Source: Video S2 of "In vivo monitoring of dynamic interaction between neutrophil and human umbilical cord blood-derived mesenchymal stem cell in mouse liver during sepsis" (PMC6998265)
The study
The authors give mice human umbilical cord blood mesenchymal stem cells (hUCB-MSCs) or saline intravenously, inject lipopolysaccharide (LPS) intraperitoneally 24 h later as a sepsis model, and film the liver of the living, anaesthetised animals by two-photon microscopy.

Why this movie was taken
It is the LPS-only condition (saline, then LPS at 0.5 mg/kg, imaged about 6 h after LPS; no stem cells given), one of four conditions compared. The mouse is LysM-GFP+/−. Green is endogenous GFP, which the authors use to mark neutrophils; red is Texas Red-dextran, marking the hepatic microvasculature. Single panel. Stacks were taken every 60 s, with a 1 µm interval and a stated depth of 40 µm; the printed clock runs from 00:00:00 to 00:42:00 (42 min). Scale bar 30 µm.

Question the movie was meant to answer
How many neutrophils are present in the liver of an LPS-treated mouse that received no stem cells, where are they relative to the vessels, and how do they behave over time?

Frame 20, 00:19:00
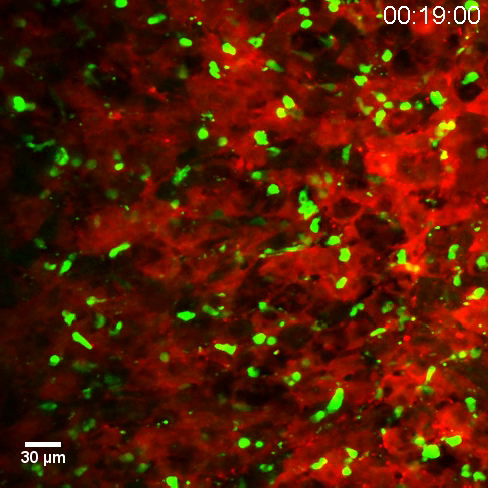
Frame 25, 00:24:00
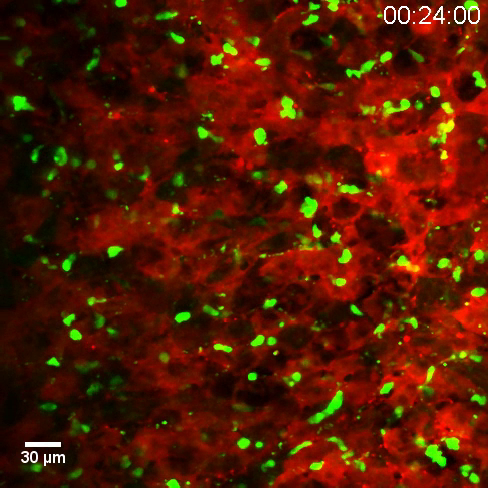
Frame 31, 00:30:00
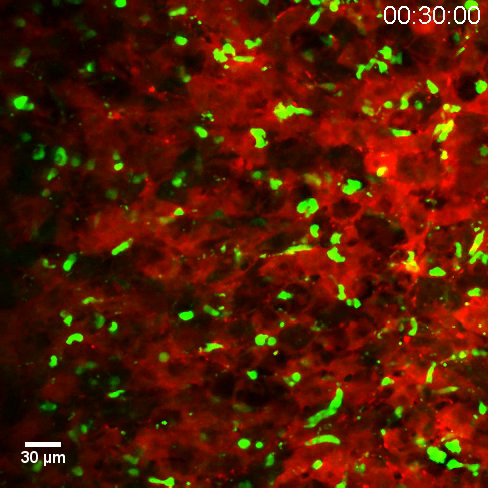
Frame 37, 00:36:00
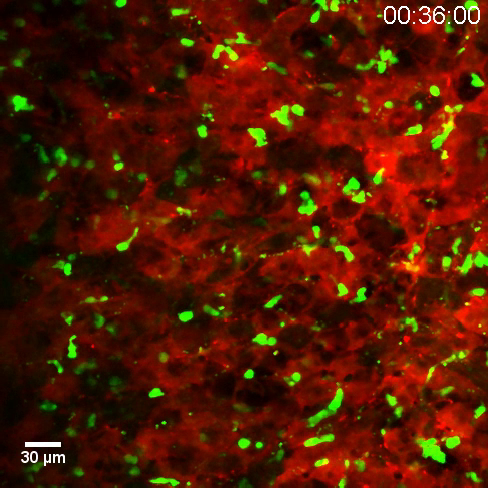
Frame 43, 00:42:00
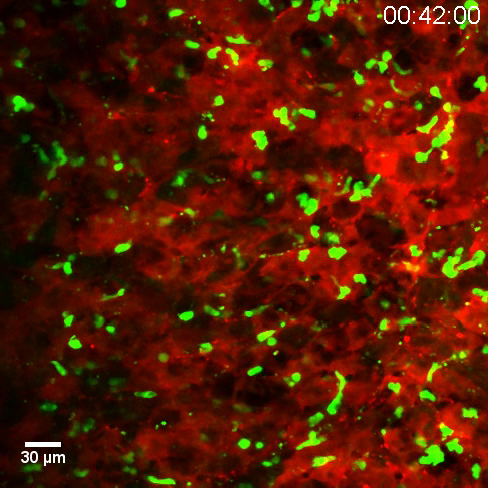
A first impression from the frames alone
A neutrophil pulls out of a dextran-rich area while its thin rear tip stays in one place. Seen: a compact body overlapping bright dextran is present at about 27-34 min. From 35-37 min it stretches toward the neighbouring cluster. Through 38-42 min a thin process still points back to almost the same spot, while the main mass lies outside the bright dextran. Inference: this could be a retained uropod, a squeeze through a constriction, or exit through a vessel wall. In other vascular beds, a leading body with a long, delayed rear is typical of transmigration. It is one of the better candidates here for a change of compartment, but hazy dextran prevents a claim of extravasation.

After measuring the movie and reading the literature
Stretching neutrophil with lagging rear; vessel exit unproven
In the liver of an endotoxin-treated mouse, one immune cell doubled in length as it left a dye-bright area because its rear moved more slowly than its front, but many cells in the same movie stretch this way and the flat images cannot show whether it left a blood vessel.

Whether this cell left a vessel cannot be tested here: the movie is flat, has no wall marker, and the one substitute test, dye exclusion, was uninformative. Red falls as much in the ring around the cell as under it, and GFP-bright pixels across the field show no consistent dextran change.

What is seen is one neutrophil in a stable movie. It overlaps the brightest dextran patch in frames 28-34, lengthens from about 13 to 26 µm by frame 40, and merges in the mask with a neighbouring cluster at frame 41, while mean red over it falls from 212 to 123. The headline needs correction: the rear lags but is not fixed. It pauses in frames 35-37, then advances 4.7 µm in five minutes. Over frames 34-40 the front moves at about 2.7 µm/min and the rear at about 0.8 µm/min. The trailing part is a rod 3-4.6 µm wide.

It is not unusual in shape. An automatic tracker finds 47 of 144 tracks in this movie stretching at least 1.5-fold to 18 µm or more within six minutes, this cell included. The front outruns the rear twofold in 37 of the 47, though that is partly built into the selection. Another cell holds a long thin process for about five minutes and withdraws it without leaving. The stem-cell-free control S1 gives 0 of 11 or 1 of 31, but few of its cells move, so it is a weak comparison.

Several results speak for a real change of compartment. The cell's fall in red is the largest of the 47 at one threshold, though matched by two others at a lower threshold. A dim-dextran gap crosses its path. The paper's histology shows leukocyte foci around the central vein and in the interstitium of LPS livers. Against this, GFP brightens from below 100 to saturation between frames 18 and 30, so depth or overlying dye probably changes too. One earlier dim streak follows the same corridor, which fits either a channel or a reused exit site. I give about 55% to confined crawling through a narrow passage and about 25% to transmigration; both mechanisms are inferred.

The paper uses this movie for counts, says neutrophils lie mostly in the bloodstream, and in the text and figures examined does not describe rear retraction. Delayed uropods in skin extravasation and sausage-like capillary crawling are already known. What remains is one more ambiguous liver example.

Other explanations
1) Transmigration with delayed uropod (about 25%). For: front-first exit from bright dextran, late rear, red-dim gap, and the paper's own histology, where LPS liver shows leukocyte foci around the central vein and in the interstitium, about 10-fold over control (Fig. 1c,d), so tissue entry is plausible in this model. Against: the rear creeps rather than being anchored; stretching is common in the field (47/144); compartment is unreadable: red under the cell is about 12-20 units below baseline but the surrounding ring falls about as much, and field-wide GFP-bright pixels differ by only +10 to -4 units.
2) Depth change in a projection (about 15% as main cause; likely contributor). For: GFP maximum in the patch rises from 75-91 (frames 18-20) to 255 by frame 30, not monotonically. Against: continuous in-plane stretch in frames 34-40.
3) Second cell or fixed structure supplies the tip (about 5%). For: dim fixed haze near (375-380,178) from frame 5 and a fixed speck at (368,194). Against: the rear is continuous with the body and moves.
4) Drift, splice: rejected.

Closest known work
Nearest: PMC10431918 (opened). In IL-1β-inflamed skin, extravasating Lyz2-GFP cells show delayed uropod detachment and marked elongation, stated to confirm Hyun et al. 2012. Same: reporter, late rear, stretching. Differs: post-capillary venules; here liver with no wall marker. What is left as new: only that a similar-looking stretch occurs in LPS liver, without proof of exit.
Hyun 2012 (J Exp Med): not found by search; known only through citing papers.
PMC4192594 (opened): neutrophils "elongated like sausages" crawl inside skin capillaries under 10 µm; same confined elongation, different tissue and stimulus.
PMC13694715 (opened): elongated uropods before full exit; protracted attachment without GPR84.
PMC10897202 (opened): polarised neutrophils crawl and release vesicles inside liver sinusoids; tail kinetics not in the passages read.
PMC7753044 (opened): neutrophil extravasation and return in LPS-inflamed brain.

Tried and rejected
Fixed tip: rejected by subpixel rear tracking. Dye exclusion as compartment test: uninformative. Drift, splices, repeats: none. Rarity of the shape: rejected, 47 of 144 tracks stretch comparably; the tracker has not been hand-checked and may include linking errors. A red fall of 60 or more as an exit marker: 0 of 47 at threshold 110 and 1 of 51 at 90, and the focal cell misses it (57 and 54), so the cut-off was not used as evidence. Comparing elongated-object counts between conditions: rejected, as S1 is dominated by one long structure near (342,312) and thresholds and red labels differ. The comparison cell's 9 µm at frame 34 in a check is a segmentation break (continuous).

